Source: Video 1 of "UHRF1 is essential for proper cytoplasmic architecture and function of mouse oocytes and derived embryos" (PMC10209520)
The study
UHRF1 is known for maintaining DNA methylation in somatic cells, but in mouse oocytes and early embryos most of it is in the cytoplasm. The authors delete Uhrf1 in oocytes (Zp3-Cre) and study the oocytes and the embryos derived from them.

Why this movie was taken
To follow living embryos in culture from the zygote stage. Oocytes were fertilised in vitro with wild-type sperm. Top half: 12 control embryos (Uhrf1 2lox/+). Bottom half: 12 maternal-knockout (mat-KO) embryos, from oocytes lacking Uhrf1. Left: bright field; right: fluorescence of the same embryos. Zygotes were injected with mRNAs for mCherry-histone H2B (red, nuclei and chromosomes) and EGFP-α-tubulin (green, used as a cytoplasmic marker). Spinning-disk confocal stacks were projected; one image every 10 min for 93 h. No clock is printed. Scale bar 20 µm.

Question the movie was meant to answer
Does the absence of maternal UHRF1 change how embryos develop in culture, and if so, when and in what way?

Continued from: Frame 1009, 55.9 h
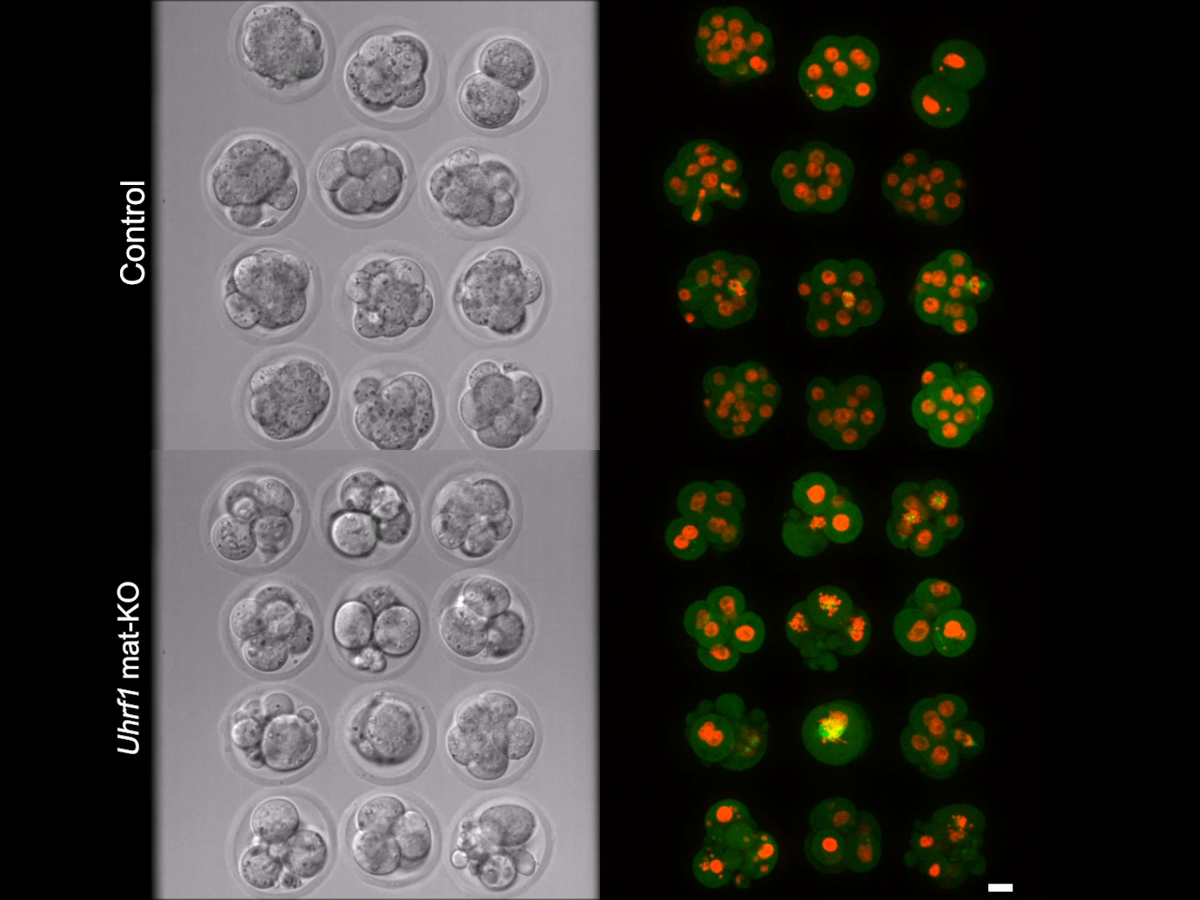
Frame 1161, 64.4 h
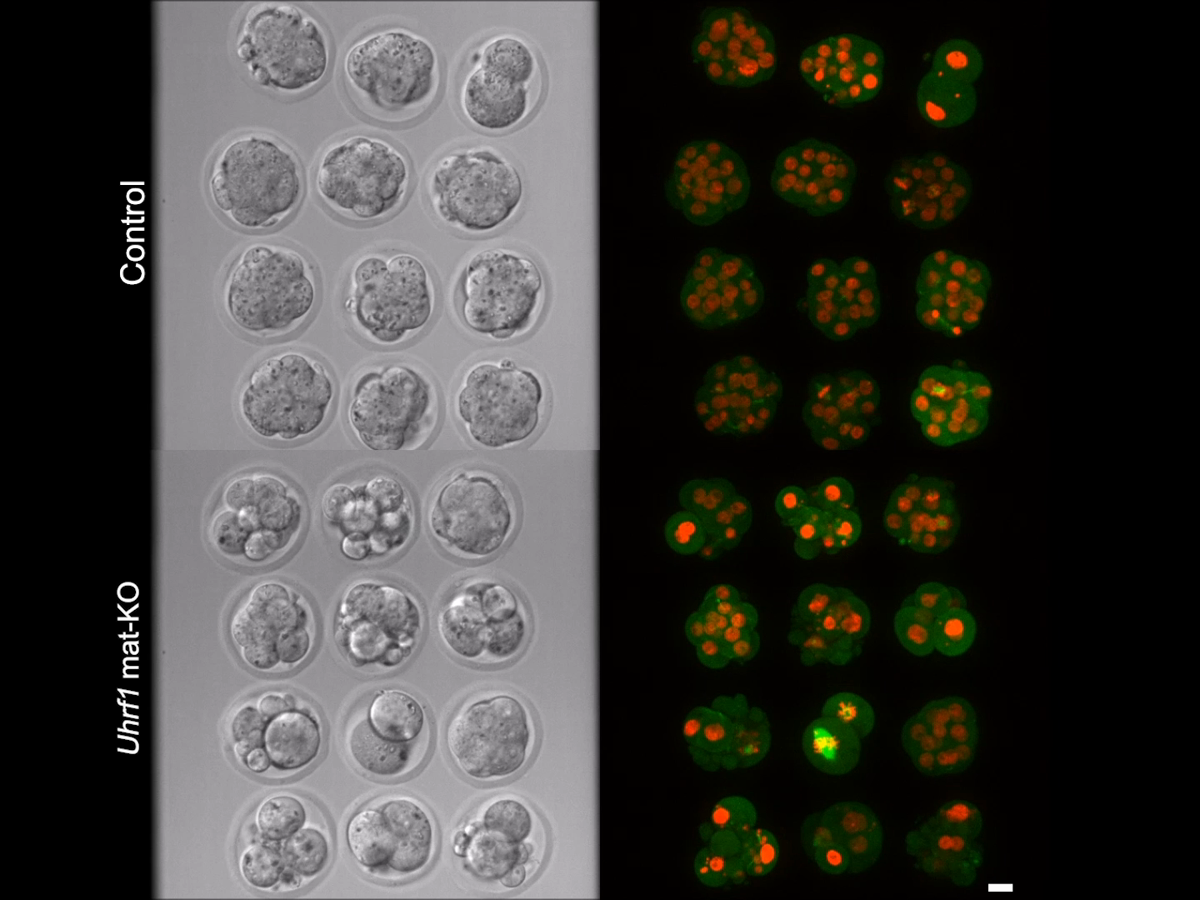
The 11 developing controls are now compact morulae. Most have well over eight nuclei, a few cells are still dividing, and none has a clear blastocoel. The two leading mat-KOs also round up into smooth, compact morulae by about 61.5 h, confirming that adhesion and cortical tension can work without maternal UHRF1. The very unequal embryo smooths its outline at 61-63 h with only about five nuclei, then loosens as a cell divides, so compaction may follow elapsed time more than cell number. A slower five-cell mat-KO resumes third cleavage from 58.8 h and has eight or more nuclei by 63 h.

The other mat-KOs split into different fates. In one, three cells condensed at 55.9 h lose their mitotic chromatin by about 59.5 h as the embryo fragments again, leaving irregular nuclei, which fits slippage or gross missegregation. In another, a lobed nucleus that recondensed from about 58 h does separate its chromatin at 60.2 h, so a probably polyploid genome can still be partitioned.

In the two-cell mat-KO, the sister cell slides clear of the spindle-bearing one and condenses by 63 h. The first cell stays condensed for at least 8.5 h, consistent with sustained checkpoint arrest, although spindle poisons hold this checkpoint more firmly than small errors do in mouse embryos.

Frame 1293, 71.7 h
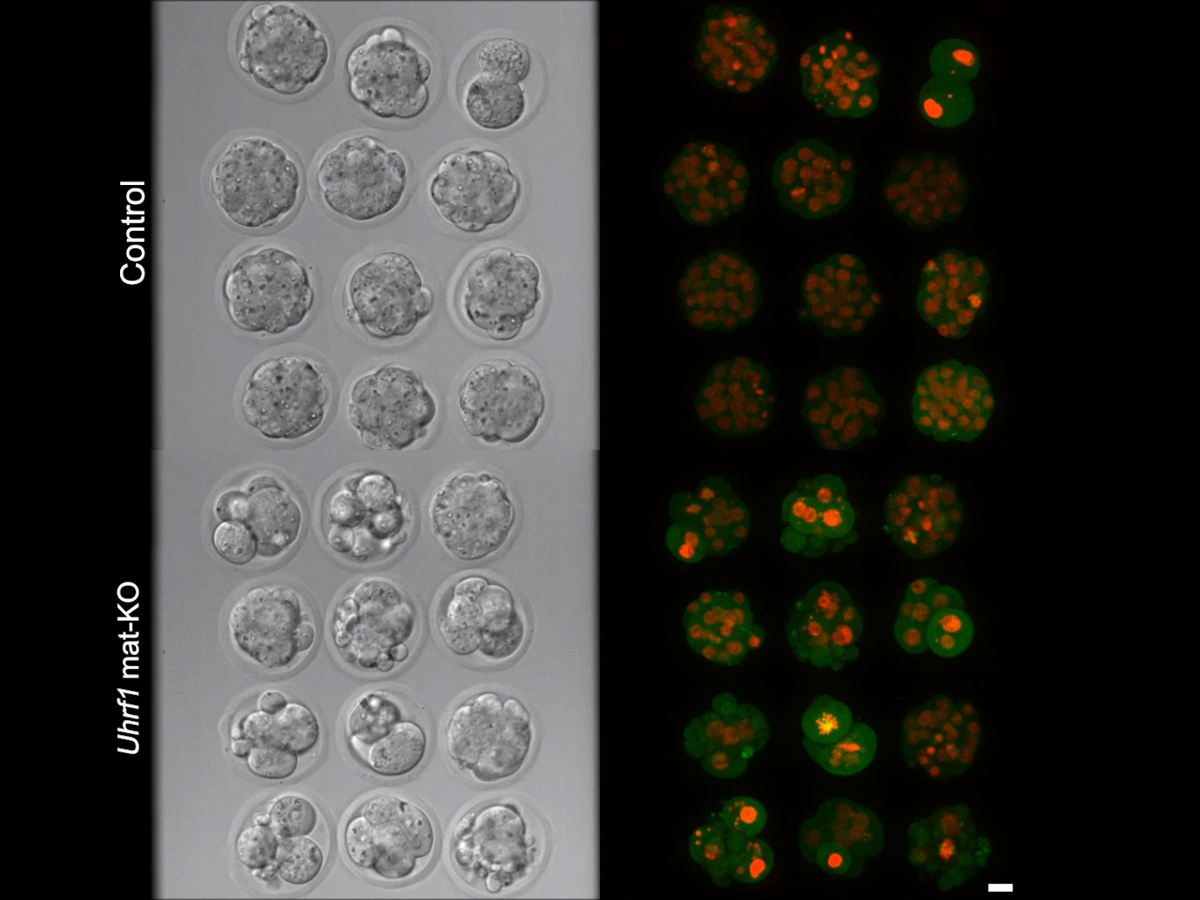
The 11 developing controls keep multiplying as compact morulae: their nuclei become smaller and more numerous, while cells still enter mitosis out of step. None shows a clear blastocoel. Their fainter H2B probably reflects a fixed reporter supply being shared among more cells and lost by turnover. The missegregating control remains two-cell and turns granular, suggesting deterioration.

The two leading mat-KO morulae also add nuclei, although one has small, unequal H2B bodies that could be fragments or condensed mitotic chromatin. A third rounds into a morula from about 68 h. In another, the main group of cells flattens together but leaves out a blastomere with a bright, lobed nucleus, so defective cells can be excluded while their siblings adhere. A slower embryo gains nuclei after a division near 68 h.

Both cells of the two-cell mat-KO remain condensed through 70.5 h, over 14 h for the first to arrest. By 71.7 h one has elongated, with streaked chromatin and weaker spindle tubulin, perhaps attempting abnormal exit; no separate daughter nuclei have formed.

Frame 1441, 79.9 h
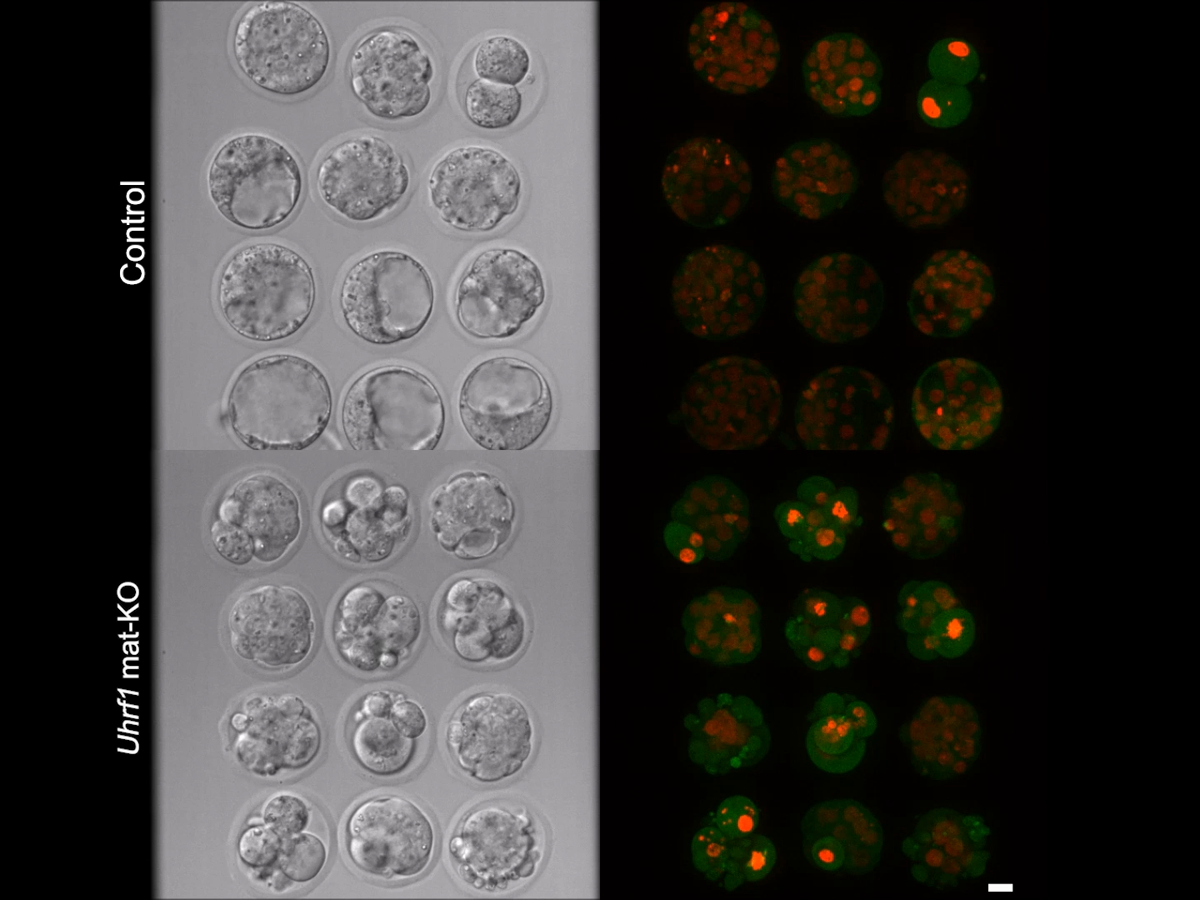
The controls are forming blastocoels: outer cells known to become trophectoderm pump sodium inward, water follows, and tight junctions hold the fluid. One control has several small cavities at 74.4 h and a single large one by 75.8 h, consistent with cavities merging under pressure. By 79.9 h about seven of the 11 developing controls clearly have a cavity; several now fill their zona, with cells pushed to one side or thinned against it. The missegregating control stays two-cell.

Most compact mat-KOs remain solid. One swells with a small cavity near 75.8 h, shrinks by 77.2 h, then shows a cavity again at 79.9 h. A control does much the same, losing its first cavity after 75.8 h and refilling by 79.9 h, so the collapse need not mean a defective seal. Maternal UHRF1 is not absolutely required to start cavitation.

In the arrested two-cell mat-KO, one cell leaves mitosis undivided by 73.1 h with a diffuse nucleus, while the other stays condensed until at least 74.4 h, then breaks up by 75.8 h with scattered chromatin bodies. Both prolonged arrests thus end without orderly division. In two other mat-KOs, a blastomere with a large or lobed nucleus recondenses from about 76 h and remains condensed.

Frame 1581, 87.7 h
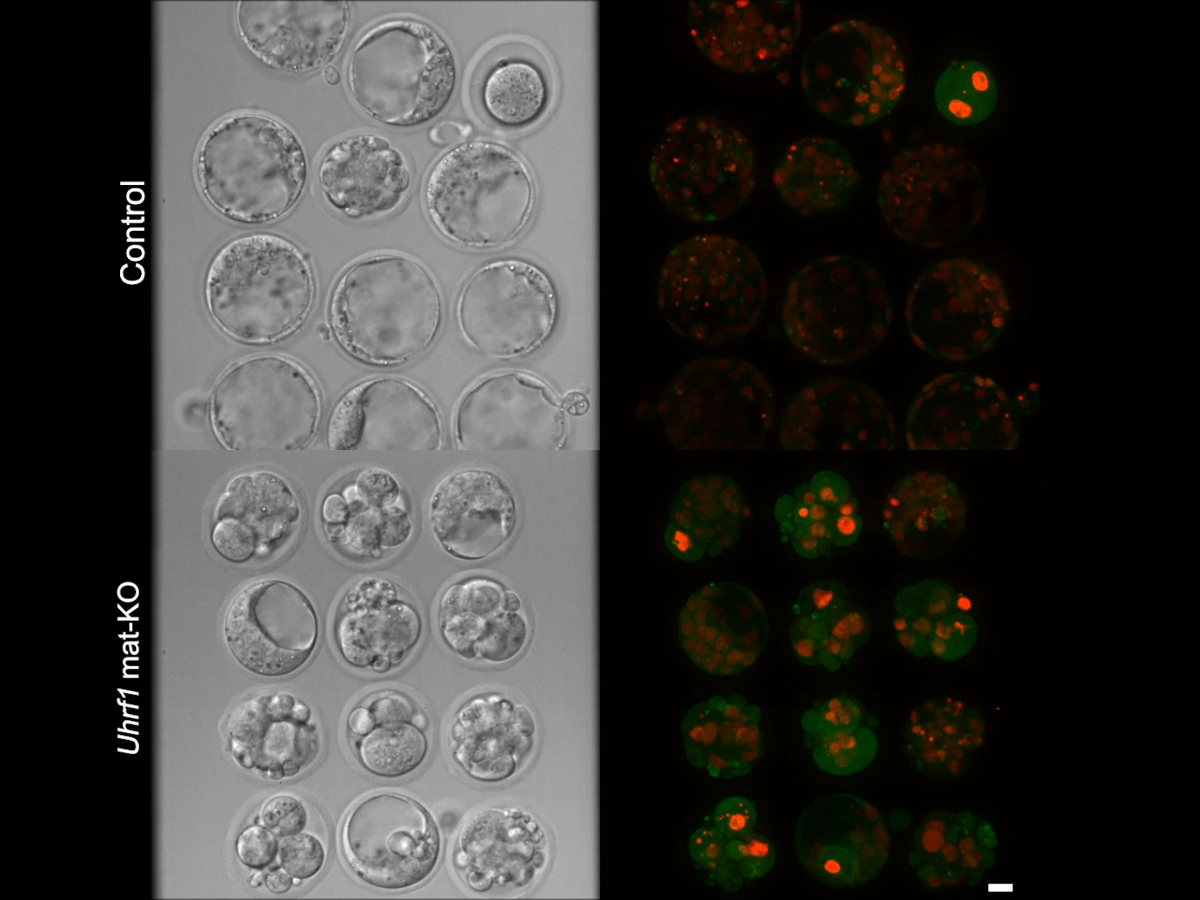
Controls are expanding their blastocysts by pumping in fluid, while a minority of mat-KOs follow later. About ten of the 11 developing controls now have cavities or the swollen form of a blastocyst; one stays solid. One control loses its cavity after 81.2 h and refills by 87.7 h. Another pushes nucleated cells through its zona from about 82.5 h, perhaps the start of hatching or escape through the injection hole.

Four mat-KOs have now cavitated. Two expand into large blastocysts. One is the very unequal embryo, and the bright, compact nucleus it retains is that of the small first-cleavage daughter, which has not divided since 11 h; the larger daughter's lineage has built this blastocyst. A third stays small, with H2B fragments suggesting cell death. The fourth, with an excluded lobed-nucleus blastomere, cavitates by 83.8 h but collapses by 87.7 h; as the control's refilling shows, this need not be permanent. Among the others, one solid mat-KO now scatters its chromatin into small bodies, probably apoptotic, and several remain fragmented groups of unequal nuclei.

The two cells of the missegregating control merge between about 82.3 and 83.8 h into one binucleate sphere. The cleft between them disappears while both nuclei persist, as in blastomere fusion or late failure of an incomplete first cytokinesis.

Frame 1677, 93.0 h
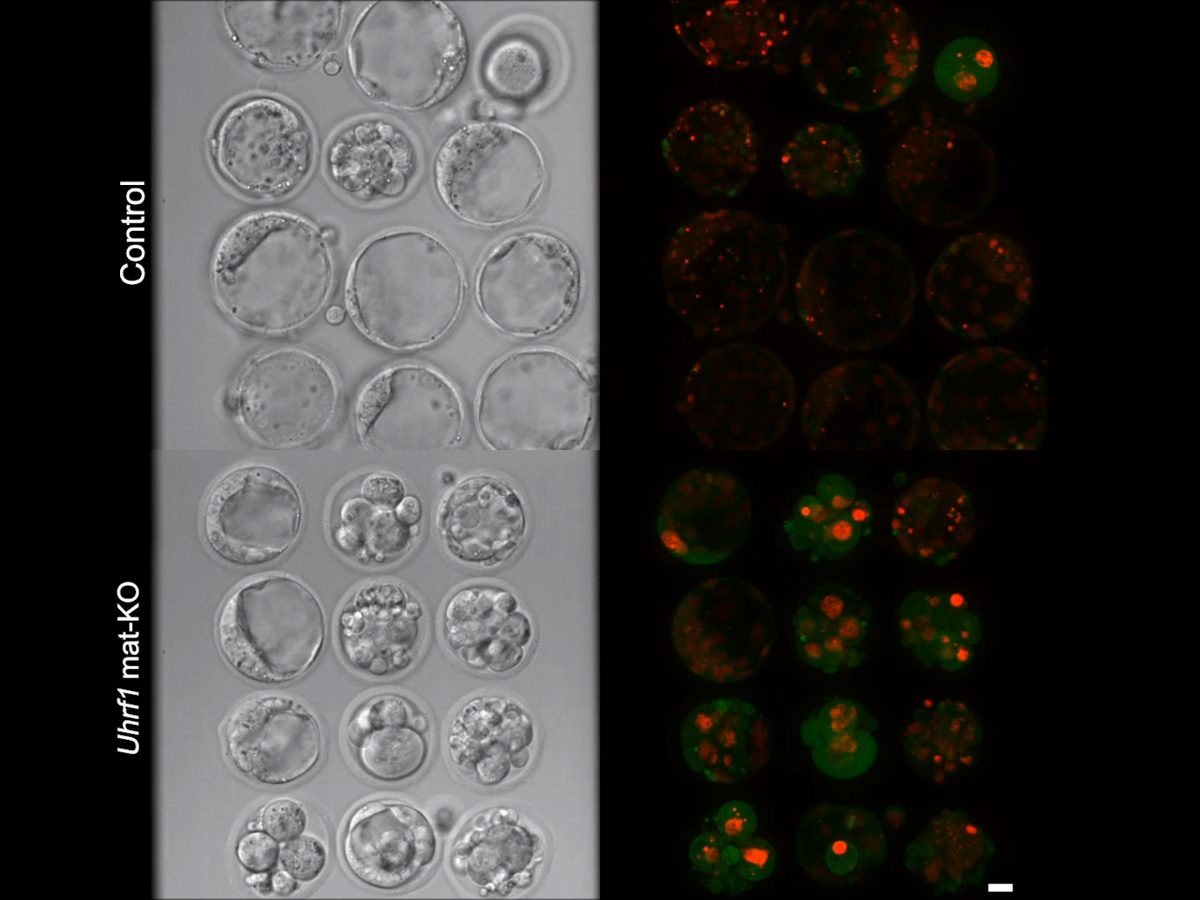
Controls finish mostly as expanded blastocysts, with thinned outer cells around the cavity and, in several, a cell cluster at one side that is probably inner cell mass. Nine of the 11 developing controls have formed clear cavities; a tenth is swollen but partly out of view. One collapses by 89.2 h and largely refills within about an hour; another shrinks from 92.1 h, so collapse alone does not mark failure. The solid control instead gathers bright H2B bodies and rounded cells, suggesting cell death.

Five of 12 mat-KOs have now formed cavities. The collapsed one refills from about 89 h and becomes large by 93 h, with its lobed-nucleus blastomere still attached. A fragmented embryo that had left mitosis undivided opens a cavity among a few large, irregular nuclei. The very unequal embryo shrinks at 92.1 h around its small cell, and the early cavity-former shrinks at 93 h. The other seven remain clusters of unequal cells, fragments and irregular nuclei.

Missing maternal UHRF1 thus brings a mobile zygote cytoplasm, slow, error-prone cleavage and fewer, later blastocysts. Paternal rescue is not shown: earlier work found paternal Uhrf1 mRNA from the two-cell stage but virtually no UHRF1 protein in surviving mat-KO embryos (PMC5643148). Damaged genomes probably limit the rest, but the molecular cause is not visible here.

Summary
The embryo starts on maternal stores, cleaves, activates its own genome, compacts through adhesion and cortical tension, then pumps fluid into a blastocoel. At 0 h all 24 were one-cell, but within hours mat-KO granules moved far more than control clusters. By 13.3 h, 11 controls were two-cell, and all 12 mat-KOs had divided or were finishing, several unequally. The groups separated during the long second interphase: chromosomes first condensed at 27.7 h in controls and 32.3 h in mat-KOs, and the interval from first to second mitosis was typically 19-20 h against 22 h or more. By 39.5 h, 11 controls were at least four-cell, against two mat-KOs. Many mat-KO blastomeres then stayed condensed for hours and ended in late division, micronuclei, single lobed nuclei or fragmentation. Eleven controls were compact morulae by 64.4 h, with two mat-KOs alongside; one control, probably abnormally fertilised, stayed two-cell until its cells merged at about 83 h. Cavities spread through controls from about 74 h. At 93 h, nine controls had formed clear cavities and a tenth was swollen; five mat-KOs had formed cavities, two of them large at the end.

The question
Yes: mat-KO embryos develop more slowly, with more faulty divisions and fewer, later blastocysts. The movie shows this clearly as a phenotype. The first sign precedes any division: in zygotes the granule pattern was preserved over 10 min in controls (correlation about 0.9) but not in mat-KOs (0.5-0.6). The 13.3 h frame shows that first cleavage is possible, though slightly late and uneven. The 39.5 h frame shows the main divergence, with scattered chromosomes and few four-cell mat-KOs; 64.4 h shows uniform control morulae beside mixed mat-KOs, and 93.0 h shows the unequal outcome. The block is incomplete, in line with the 20% expanded blastocysts reported earlier for such embryos (PMC5643148). The movie answers the mechanism not at all: methylation, transcription and DNA damage are unseen. With 12 embryos per group, one recording, and overlapping timing, the small lag at first mitosis remains uncertain.

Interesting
1. Control zygotes hold coarse dark clusters almost still, whereas mat-KO granules are sparse and mobile (0-7 h); the difference is smaller but persists at the two-cell stage. The difference itself is secure, and the paper's second movie shows it too. UHRF1 is built into the cytoplasmic lattices of eggs and embryos (PMC13060343, PMC13728194), so lost tethering is likely, with moderate confidence; stronger cytoskeletal stirring is the alternative. Test with granule tracking under actin or microtubule inhibitors, electron microscopy, and rescue with UHRF1 excluded from nuclei.

2. Prolonged mitosis often precedes undivided exit or fragmentation, while neighbouring cells can divide normally. In one cell the two sets separated, then merged (41.3-41.7 h), so some exits are failed divisions rather than slippage. Checkpoint arrest is possible, but this checkpoint is weak in early mouse embryos (PMC10965688); spindle faults or DNA damage are alternatives, and fragmentation could be parallel. Test with kinetochore and DNA-damage markers, checkpoint inhibition and chromosome counts.

3. Early speed did not predict mat-KO outcome: the two leading morulae, one from the single-pronucleus egg, ended small or fragmented, while three slower embryos made large blastocysts. Two of these carried an abnormal cell; in one, a tiny first-cleavage daughter stayed undivided from 11 h while the other daughter's lineage formed the blastocyst with few, large nuclei. Compaction and fluid pumping may thus be partly independent of cell number. The observation is fairly secure, its meaning tentative. Test with CDX2, SOX2 and ZO-1 staining, single-cell ploidy and removal of abnormal blastomeres.

